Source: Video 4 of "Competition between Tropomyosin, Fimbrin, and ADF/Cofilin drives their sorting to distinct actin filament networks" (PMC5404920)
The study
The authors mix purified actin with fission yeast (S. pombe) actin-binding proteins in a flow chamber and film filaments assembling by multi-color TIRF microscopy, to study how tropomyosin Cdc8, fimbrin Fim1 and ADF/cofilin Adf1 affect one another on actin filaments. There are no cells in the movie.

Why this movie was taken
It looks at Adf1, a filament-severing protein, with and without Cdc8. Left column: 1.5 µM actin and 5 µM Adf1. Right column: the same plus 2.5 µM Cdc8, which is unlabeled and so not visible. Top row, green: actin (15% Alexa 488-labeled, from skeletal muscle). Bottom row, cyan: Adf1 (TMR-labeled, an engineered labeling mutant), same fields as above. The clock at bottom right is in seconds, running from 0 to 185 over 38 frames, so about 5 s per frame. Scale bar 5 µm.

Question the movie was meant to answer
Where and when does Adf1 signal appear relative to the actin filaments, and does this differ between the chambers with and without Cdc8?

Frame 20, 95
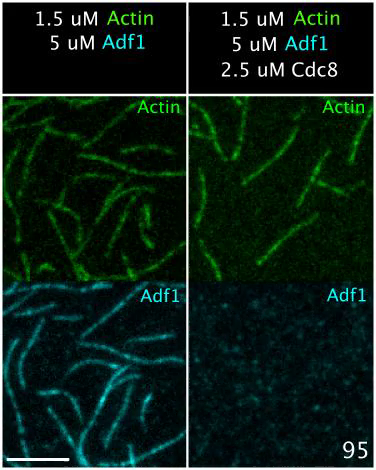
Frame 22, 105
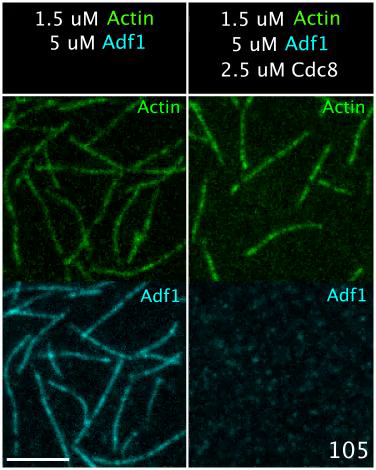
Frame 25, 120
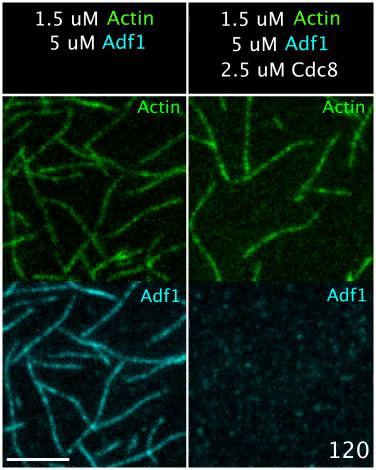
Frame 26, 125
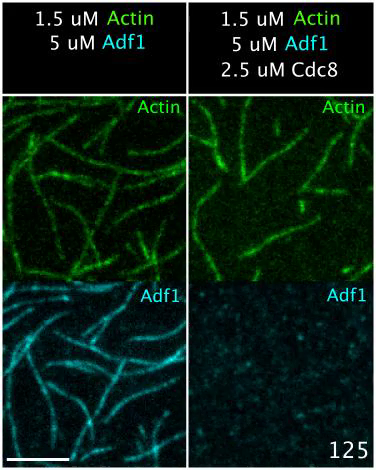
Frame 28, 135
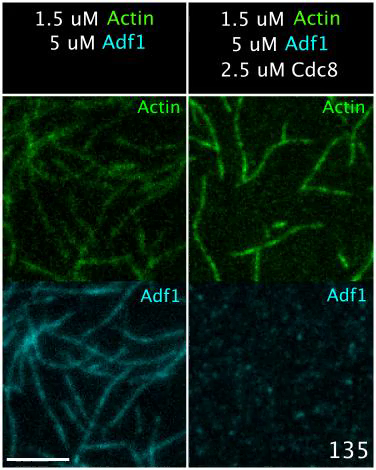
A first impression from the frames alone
Under Cdc8, an Adf1 patch starts at a fixed interior site as well as the tip, fills toward the pointed end, and stops at an inner edge. Frames: faint Adf1 lies near the older end by about 95 s. By 115 s a distinct spot sits about 2 µm inside the tip. A tip spot joins it, and by 160-185 s the two form a streak of up to 2 µm. The edge facing the growing end hardly moves for about 70 s, although actin just beyond it is nearly as old. Established: cofilin binding is cooperative, and high-speed AFM work reports clusters growing toward the pointed end. Inference: age alone does not explain a fixed edge. The interior spot may mark a seam or gap between two Cdc8 cables, with an intact cable blocking the barbed-end side. Simple depletion of Cdc8 is unlikely, because each tropomyosin dimer spans several actin subunits and 2.5 µM should exceed what 1.5 µM actin can bind.

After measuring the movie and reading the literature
Cofilin patch keeps one edge fixed under tropomyosin
On one tropomyosin-treated actin filament, the severing protein cofilin started at a spot about 2 µm inside the old end and filled in toward that end while its other edge did not advance; the paper appears to plot this very filament, and one-way growth of cofilin clusters is already known.

What could not be tested comes first. Cdc8 is unlabelled in this movie, and I could not measure the direction of Adf1 growth without Cdc8. The cause of the fixed edge is therefore open, and the claim rests on one clean filament.

Cofilin severs old actin, and tropomyosin keeps it off. The lower central filament shows how Adf1 eventually gets in. Aligned to its right end, actin speckles stay fixed and growth is on the left, so the right end is pointed. Adf1 appears about 2 µm inside by about 70 s and near the tip by about 90 s. The barbed-side edge stays at 1.9-2.3 µm to 182 s, and actin just past it stays bare although it is at least 185 s old. The pointed side fills until the two patches merge by about 170 s. The patch moves with the filament, so it is not dirt.

A second alignment sharpened and narrowed this. Under both alignments the barbed-side edge never advances; it drifts slightly back, about -3 nm/s. The gradual pointed-ward creep before merging is clear with speckle registration (-7.9 nm/s, n=9) but not with simple tip alignment (-3.8, interval includes zero). Under tip alignment the tip patch's edge moves barbed-ward. The last gap closes within a few frames, possibly from both sides.

The paper already plots this. Fig 6B appears to be the same filament for longer, and the text says clusters load near the pointed end and spread cooperatively. The passages I read do not mention the fixed edge or direction.

The reader's Cdc8 barrier remains a serious rival (35%): Fig 6F shows short Cdc8 remnants vanishing between Adf1 spots. I lean slightly to growth biased toward the pointed end (45%). High-speed AFM saw clusters grow only that way and predicted that they would strip tropomyosin on the pointed-end side, and a later patch in Fig 6B widens the same way. Interior puncta also form without Cdc8, so the interior start needs no seam.

A second filament is ambiguous, and no other movie could test it. About 12-15 patches per late frame sit on actin; I scored two.

Verdict: a real observation, already plotted, and a new case of a known kind. Three-colour kymographs scored for polarity on many filaments would separate the two leading causes.

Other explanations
1) Cdc8 on the barbed side holds the edge, with Adf1 starting at Cdc8 gaps or seams and filling in when the short Cdc8 stretch between the two spots is lost (close to the reader's view): about 35%. For: Fig 6E-F shows Adf1 abutting Cdc8 and short Cdc8 remnants between Adf1 spots vanishing within 20 s; rapid gap closure at frames 33-35, possibly from both sides; Cdc8 seeds at random sites. Against: the second patch in Fig 6B has the same polarity; interior Adf1 puncta on older filament parts form without Cdc8 at 500 nM Adf1, so an interior start needs no seam.
2) Nucleotide-age gradient (the authors' account of where Adf1 loads): about 10% for the edge. It fits loading near the pointed end, but actin past the edge is at least 185 s old and bare.
3) Registration, drift or glass-stuck specks: about 5% for the fixed edge, which holds under two alignments and moves with the filament; alignment does affect the creep of the other edge.
4) Second filament under the patch: under 5%; actin there is dim, not doubled.
5) Cdc8 depletion: unlikely by stoichiometry (inference, untested).

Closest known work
Nearest: PMC4337605 (Ngo 2015, HS-AFM; opened at passages): cofilin clusters grow only toward the pointed end, and the Discussion predicts pointed-ward growth by displacing tropomyosin. Differs: human cofilin, nm scale; in the passages read tropomyosin is discussed, not tested.
PMC5404920 (source; opened): apparently the same filament plotted, cooperative spread reported; direction and fixed edge not stated in passages read.
PMC11296705 (2024, HS-AFM; opened at passages): unidirectional growth again, cause said to be unclear.
PMC7961102 (search abstract only): the two cluster boundaries sever differently.
PMC6829654 and PMC6557641 (opened at passages): Cdc8 phosphorylation/Adf1 and Cdc8/Ain1/Fim1; no cluster direction in what I read.
PMC5505869 (keyword query, no match).
Left as new: one micrometre-scale example with tropomyosin present.

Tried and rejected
Second filament (upper left of the Cdc8 field): interior spot with right edge steady at about 0.16-0.24 µm (registered axis) in frames 24-35, then at frames 36-38 the whole signal, right edge included, jumps 0.9 µm toward the non-growing end, where registration is poor and another filament crosses; it neither supports nor refutes. Random-box null contaminated by patches and overlay text. Tip-alignment check weakened the gradual-creep claim. Cdc8-free direction test not done: Adf1 coats those filaments too fast for isolated patches. Video 6 unsuitable. Searches found no paper measuring cofilin cluster direction by fluorescence with tropomyosin; Wioland 2017 was not retrievable.

